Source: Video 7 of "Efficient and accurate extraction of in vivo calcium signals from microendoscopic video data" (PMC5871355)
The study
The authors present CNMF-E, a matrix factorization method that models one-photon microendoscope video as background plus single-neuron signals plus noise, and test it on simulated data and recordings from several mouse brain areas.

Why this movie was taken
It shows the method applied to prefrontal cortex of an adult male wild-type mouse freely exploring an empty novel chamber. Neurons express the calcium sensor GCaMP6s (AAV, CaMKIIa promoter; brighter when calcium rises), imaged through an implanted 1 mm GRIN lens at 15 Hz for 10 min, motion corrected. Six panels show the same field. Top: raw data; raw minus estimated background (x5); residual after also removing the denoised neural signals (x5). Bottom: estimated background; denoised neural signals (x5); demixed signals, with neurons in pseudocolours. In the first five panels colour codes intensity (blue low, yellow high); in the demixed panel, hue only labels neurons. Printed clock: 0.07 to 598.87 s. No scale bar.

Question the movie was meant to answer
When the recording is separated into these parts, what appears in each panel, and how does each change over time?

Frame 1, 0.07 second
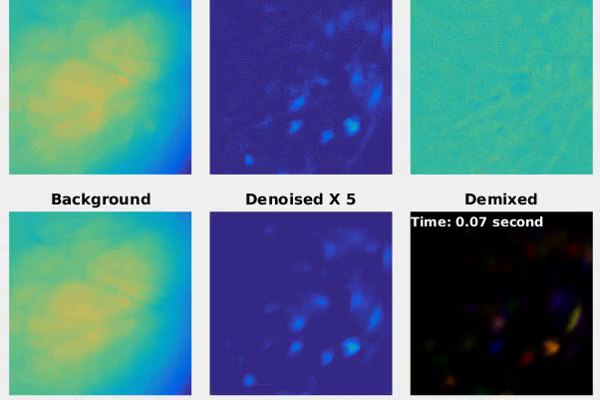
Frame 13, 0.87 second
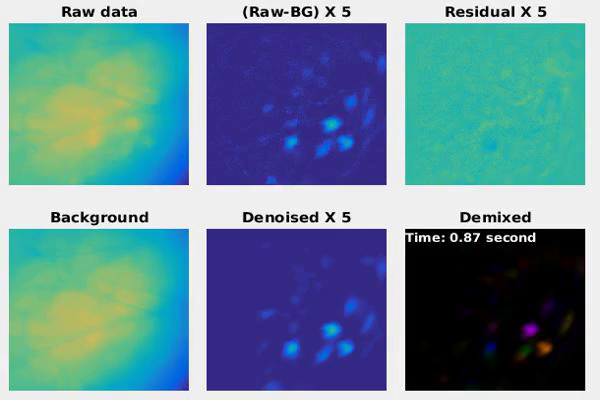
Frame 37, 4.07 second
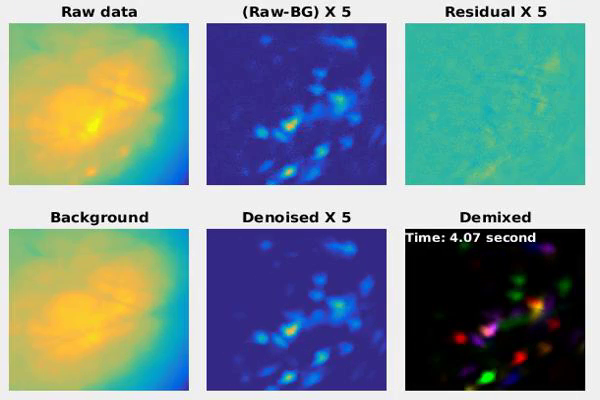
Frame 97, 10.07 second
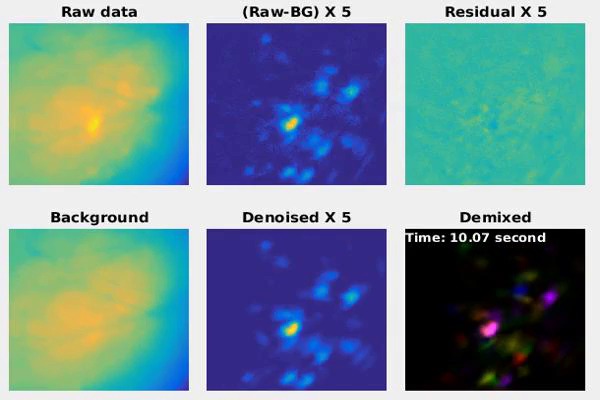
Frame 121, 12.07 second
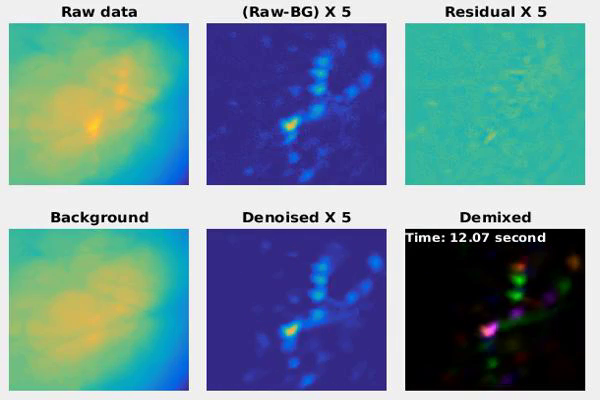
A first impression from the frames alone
The brightest glow and the resolved neurons occupy largely different parts of the field. Seen: the glow peaks left of centre, yet through ten minutes resolved sources lie mostly in the other half, including dim tissue near the lens margin, while the upper left stays almost empty. The field may span a laminar boundary, with neuropil-rich layer 1 beside a soma-rich layer, or somata on one side may lie below focus (guesses). If so, part of the background would be a biologically distinct dendritic signal.

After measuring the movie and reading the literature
Bright haze spans cell-rich and cell-poor areas
In this one mouse prefrontal recording an upper-left patch glows but shows few and only weak neurons for ten minutes, yet the very brightest haze also contains active neurons, so glow and neurons are not kept apart; why the patch is poor in cells is untested.

The anatomical tests this finding needs (histology, lens tilt, a two-photon stack) cannot be run here, so its cause is untested. The test of its headline came out against it.

The first reader saw haze and neurons in different parts of one prefrontal field. Of 81 activity peaks, 39 are in the left half and 14 lie in the brightest tenth of the haze. That tenth holds a fifth of all activity, the most of any tenth, and the strongest activity is just below-left of the glow peak. The excess misses significance against shifted maps (p=0.07), so I claim only that no exclusion is seen. In 3 of 3 other whole-field movies the brightest tenth also holds the most activity.

What survives is narrower. One upper-left sector, 15% of the field and picked after seeing the map, has 4 of 81 peaks against 12 expected, and 0 of 55 strong ones; without using fitted footprints it has 8 of 106 and 0 of 48. It is as bright as cell-bearing tissue but fluctuates 8 to 16 times less in the processed panels, figures inflated by a display floor. It is stable between halves and appears in the filtered raw panel, where cells elsewhere are easily found. With gain raised, weak spots appear, so it is poor in visible activity, not empty. By quadrant the peak counts are much more even (15, 23, 24, 19).

Does the sector's haze carry its own signal? It follows haze over the cell-rich area at r=0.98 and summed neural activity at r=0.58. Its unique share is 4-5%, less than the 6-9% of a cell-bearing control sector. Against a simple blur, that small remainder correlates -0.25 to -0.32 with neural activity, unexplained. A dendritic part is unproven, not excluded.

Among causes, defocus gets no support: 46 matched spots in the sector are no wider than elsewhere, though very deep cells would be missed. A layer boundary is possible, since a 1 mm lens sat 0.5 mm from the midline, but orientation and scale are unknown. I put ordinary uneven coverage at about 60%, a soma-poor layer at 20%, focus or tilt at 10-15%.

Figure 7C already plots the pattern: about 5 contours clearly inside the sector, all found only by the new method, of 225 in total (eye count). The prefrontal text passages do not discuss it. The nearest paper I opened, PMC6338468, reports field-wide neuropil signal in soma-free areas. Only the numbers for one sector are left as new.

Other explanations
1. Soma-poor layer (such as layer 1) at the upper left (about 20%). For: 1 mm lens centred 0.5 mm from the midline, so its full face could reach superficial layers (inference); sector stable across both halves. Against or untested: no histology, orientation or scale; haze time course no more distinct than in a cell-bearing sector, which is not decisive because dendrites of the same cells would share it.
2. Somata below focus or tilt (about 10-15%). Test: width of amplitude-matched spots. Sector 62 px (46 events), lower left 66 (505), upper right 77 (673), lower right 85 (605): not wider, so no support. The floor could shrink dim spots, and cells too deep to make spots are not excluded.
3. Detection settings alone (under 5%). L_min 0.9 and P_min 15; weak unfitted spots exist. Against: the unthresholded raw panel shows the same gradient, and raw-minus-background peaks are as scarce, 0 of 48 strong.
4. Vignetting: fits the dark lower-right corner, not the sector, which is as bright as cell-bearing tissue.

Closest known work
Nearest, PMC6338468 (opened at passages): one-photon GRIN imaging of striatal cholinergic neurons; neuropil fluctuations synchronous across the field, also measured in soma-free areas, read as a mean-field network signal. Same: shared background in cell-free regions. Differs: cell type, area, slice and two-photon evidence; no cell-poor sector. 
PMC5871355 (source, opened): same data, contours plotted.
PMC12068630 (opened at passages): GRIN implantation including mPFC, raw fields beside extracted cells; no claim on glow versus cells in the passages read.
PMC9537509 (opened at passages): multi-plane mPFC miniscope; relevant to the focus rival only.
PMC12048154 (abstract only): GRIN aberrations lower the number of cells laterally, two-photon.
Left as new: only the numbers for one sector of an already plotted map. The title/abstract searches were limited.

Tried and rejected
Footprint elongation to find the lens axis (36 elongated of 77 footprints): bootstrap centre spanned the field and shuffled orientations fitted as well. Residual local correlation: flat, 0.41-0.50, no discrimination. Static edge contrast as a focus measure: dominated by borders and the dark corner. Top-decile enrichment: p=0.07, not claimed. Background fading of about 15% occurs in all quadrants and does not explain the pattern. Unique haze in the sector: weakly negative with neural signal (-0.25 to -0.32), unexplained. Quadrant split of peaks: 15, 23, 24, 19, much weaker than the sector result.

